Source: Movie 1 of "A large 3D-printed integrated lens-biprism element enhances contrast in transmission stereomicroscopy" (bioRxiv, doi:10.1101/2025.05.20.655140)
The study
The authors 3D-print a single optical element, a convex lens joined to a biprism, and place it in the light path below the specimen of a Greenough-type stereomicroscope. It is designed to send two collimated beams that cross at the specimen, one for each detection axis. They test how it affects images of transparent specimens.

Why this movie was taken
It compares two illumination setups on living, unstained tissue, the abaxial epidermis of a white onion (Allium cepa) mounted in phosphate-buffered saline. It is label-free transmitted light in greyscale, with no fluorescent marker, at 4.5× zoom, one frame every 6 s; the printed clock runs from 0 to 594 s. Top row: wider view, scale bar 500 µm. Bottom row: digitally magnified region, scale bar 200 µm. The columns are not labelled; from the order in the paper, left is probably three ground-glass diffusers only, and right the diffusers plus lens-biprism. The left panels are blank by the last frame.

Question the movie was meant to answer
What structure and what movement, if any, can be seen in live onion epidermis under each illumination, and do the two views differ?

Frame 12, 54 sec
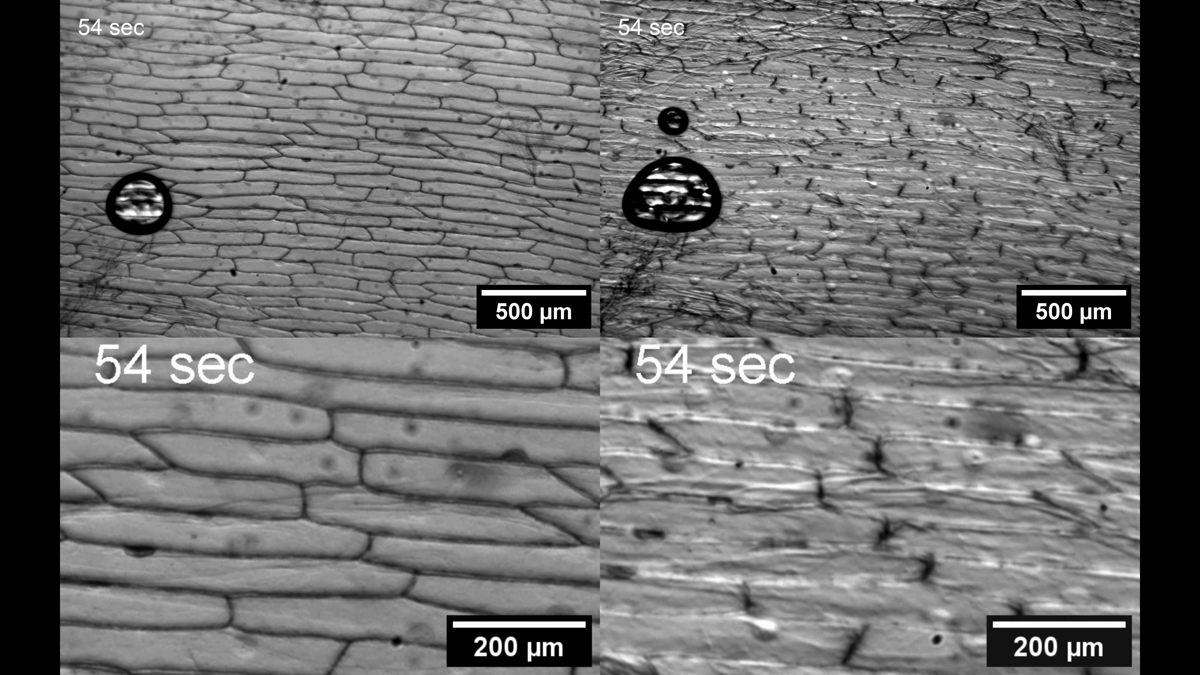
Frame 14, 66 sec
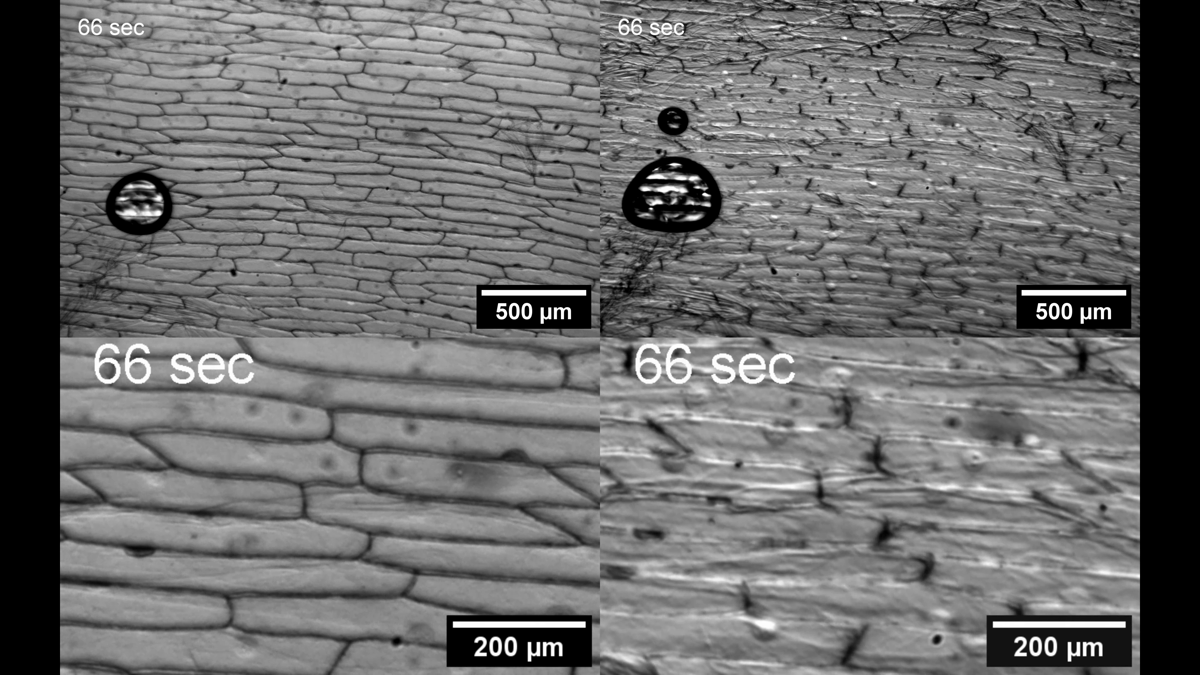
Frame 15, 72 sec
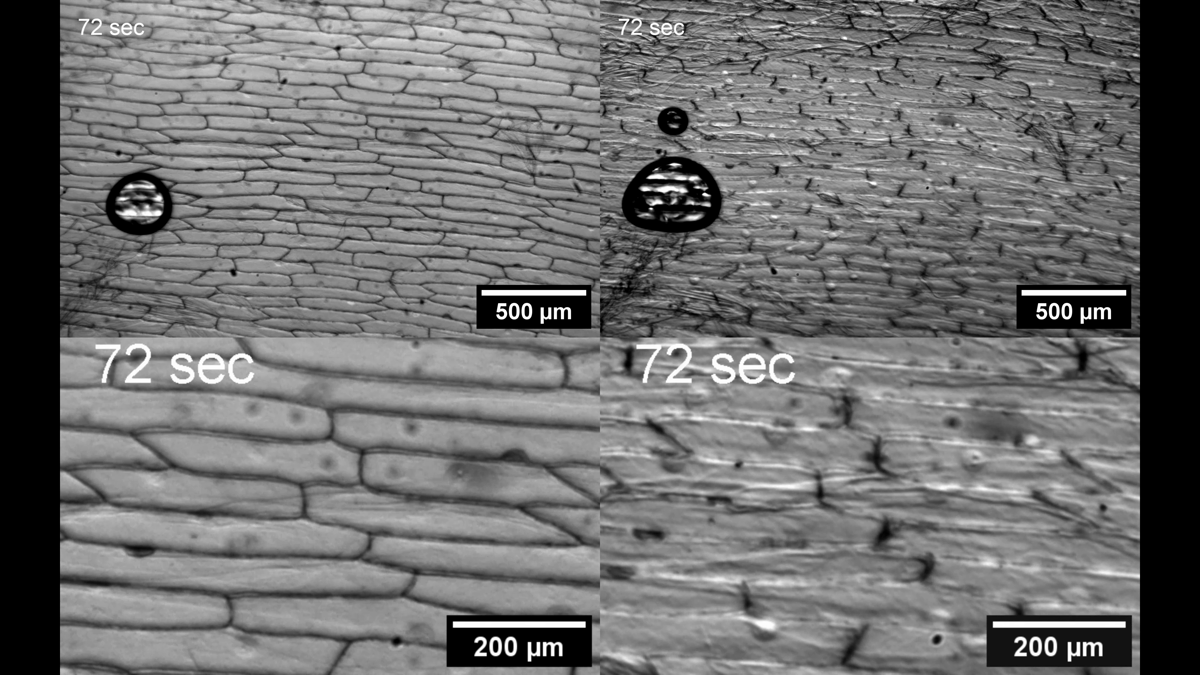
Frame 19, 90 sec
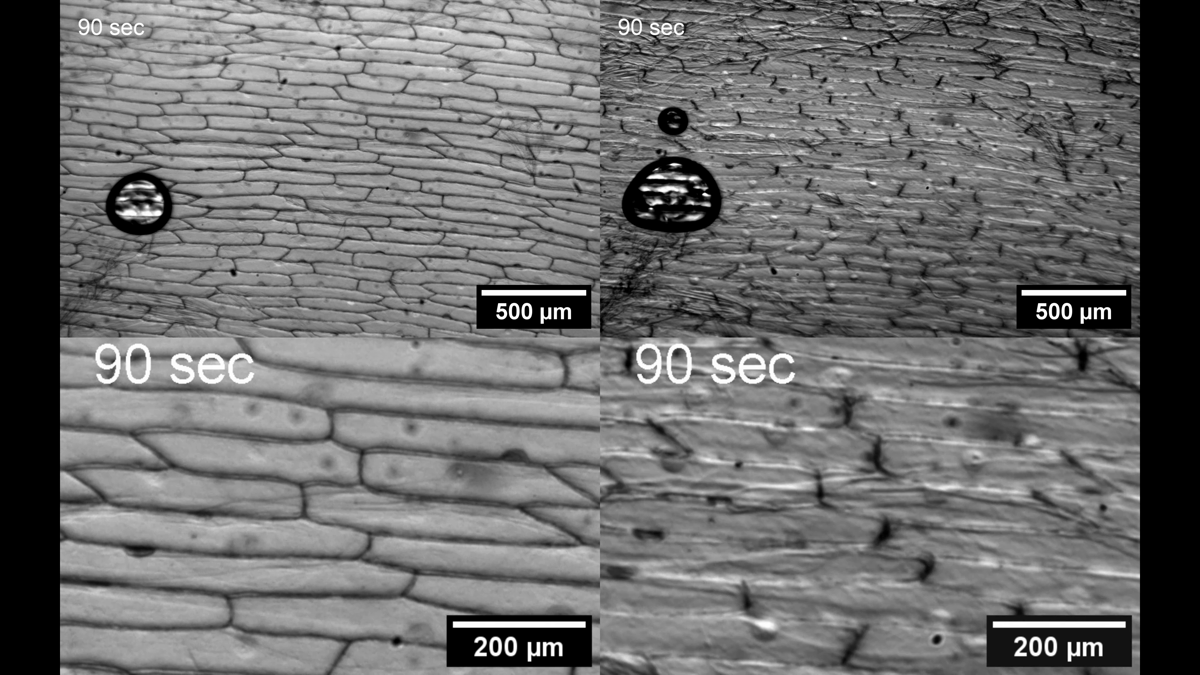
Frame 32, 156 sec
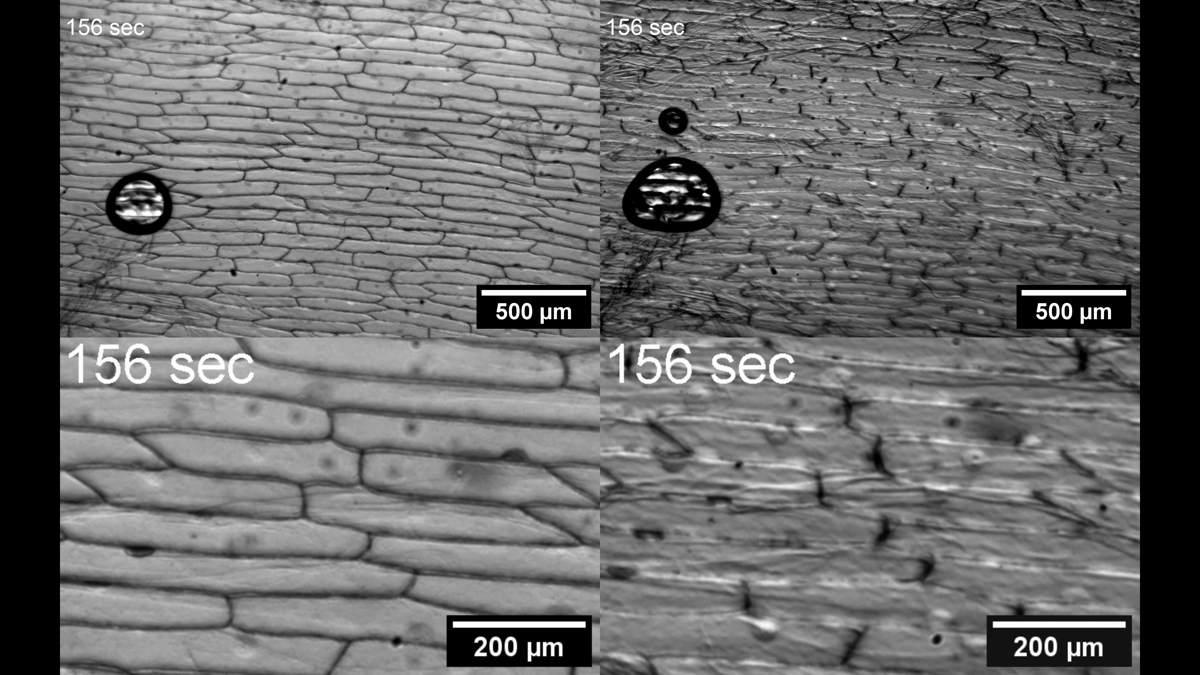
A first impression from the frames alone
Dark lower arm at one cell end forms, fades, returns and fades again. Seen: the lower arm makes a clear V with the oblique line from about 54 s to 240 s, is pale by 306 s, frayed near 354-360 s, distinct again at 402-438 s, fragmented by 486 s, and only partly recovered by 546 s. The end wall itself stays in place. Inference: this fits a labile pool or transvacuolar strand of cytoplasm at the turning point, which repeatedly assembles and is drained. Reversible wall tilt or lensing is an alternative.

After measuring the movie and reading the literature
Flickering dark patch in an onion cell corner
In one corner of one living onion skin cell, a dark patch on a wall that stays in place fades and returns over ten minutes; moving cytoplasm bending the light is the likeliest cause but was not tested.

No test here can identify the cause: the tissue is unlabelled and there is no focal series. The tests for directed flow came out negative, and a positive control showed them to be weak. Injected spots were recovered only if strong and slow (about 0.2-0.5 µm/s) and were missed at about 1 µm/s, near published streaming speeds from tobacco leaf cells.

What is seen is one corner of one cell. The lower arm of a dark V at an oblique end wall is about 0.6 of field brightness in the first four minutes, 0.79 at 312-336 s, 0.44 at 432 s, 0.75 near 490 s and 0.66 at 552 s. That is two dark episodes, as the first reader described. Whole-field drift is below a pixel, sharpness is steady, and the end wall stays within 0.5 px SD.

The outline is mostly anatomy. In the separate diffuser recording, a permanent dark side wall meets the end wall at the same corner. The V is therefore a cell corner on which extra contrast comes and goes. Similar variation occurs elsewhere: four of nine other junction sites vary more, and six of nine show at least two episodes at 0.6 SD. At stricter thresholds the arm is more distinctive (two of nine at 0.8 SD, none at 1 SD). Two episodes are also what correlated noise yields.

Peripheral cytoplasm sliding and thickening on the wall is my favoured inference, because the patches are granular and fragment and dark bodies appear on the adjoining wall. Several measurements go against a simple reading. The half-disc partly follows the arm (r = 0.53), a static spot on the same wall also varies (SD 0.071), the cell interior dims near the second episode, and the adjacent bright band shifts and is anticorrelated with the arm. Over a larger box the darkening is nearly balanced. The paper's optical model makes contrast follow the curvature of refractive index, so a change in vacuole-membrane shape could do this without cytoplasm arriving. Darkness is not thickness, and "repeatedly assembles and is drained" is not shown.

The preprint names cytoplasmic streaming and wall-space fluid movement in this movie without measuring either. Fig. 4 only marks nuclei, and Figs 1-3 contain no onion. Vigorous organelle movement in cytoplasmic strands of epidermal cells, with onion among the material studied, is known. What remains new is one unlabelled brightness trace, of low interest without a marker and faster imaging.

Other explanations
1) Lensing by shape change of the tonoplast or wall tilt, without net cytoplasm arriving (about 22%). For: the adjacent bright band moves (centroid 452.3 to 456.6 px) and is anticorrelated with the arm in level (-0.54), though not frame to frame (-0.04); the half-disc covaries; the arm change is 0.67 uncompensated in a 36 x 17 µm box but 0.07 in a 52 x 31 µm box; the paper makes contrast follow the second derivative of refractive index. Against: granular fragmenting texture, stable end wall. Cytoplasm flow could itself cause such shape change. 2) Transvacuolar strand (about 5%): the arm follows the side wall rather than crossing the vacuole; faint oblique threads are not linked to it. 3) Fluid in the wall space, as the authors propose for the movie (about 4%): not separable; granules argue for cytoplasm. 4) Local focus or illumination artefact (about 4%): whole-field drift, focus and brightness are excluded as sole cause, but a local focus change is not.

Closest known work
Nearest, PMC2504477 (passages opened): actin cables in longitudinal and nucleus-directed cytoplasmic strands of onion and other epidermal cells; the most vigorous organelle movement was seen in such strands. Same tissue type and process; differs in being fluorescent, with no cell-corner time course in the passages read. What is left as new: one unlabelled corner's brightness trace, not a new mechanism. PMC3953408 (passages opened): mitochondria turn round on circular actin bundles in Arabidopsis root hairs; a turning point, but another cell type. PMC4591342 (passages opened): N. benthamiana means of about 3 µm/s for the MyoB compartment and 0.6-1.5 µm/s for organelles and a cytosol tracer, i.e. about 4-18 µm per 6 s. PMC13680970 (passages opened): N. benthamiana organelles spend 2-7% of time in linear motion, 50-60% wiggling. PMC4411111 (abstract only): transient strands and bulbs.

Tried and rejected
Whole-field brightness, drift and focus as sole cause. Rhythm (p = 0.17; 2 episodes against 2.8 in noise). Packet from end wall to arm (p = 0.39). Directed granule transport: none found, but the positive control shows the test misses faint spots and realistic streaming speeds, so it is uninformative. Half-disc as a fixed reference: weakened, since it covaries with the arm (r = 0.53); its identity is untested. Diffuser panel as a negative control for the fading: not valid (different time, lower contrast).

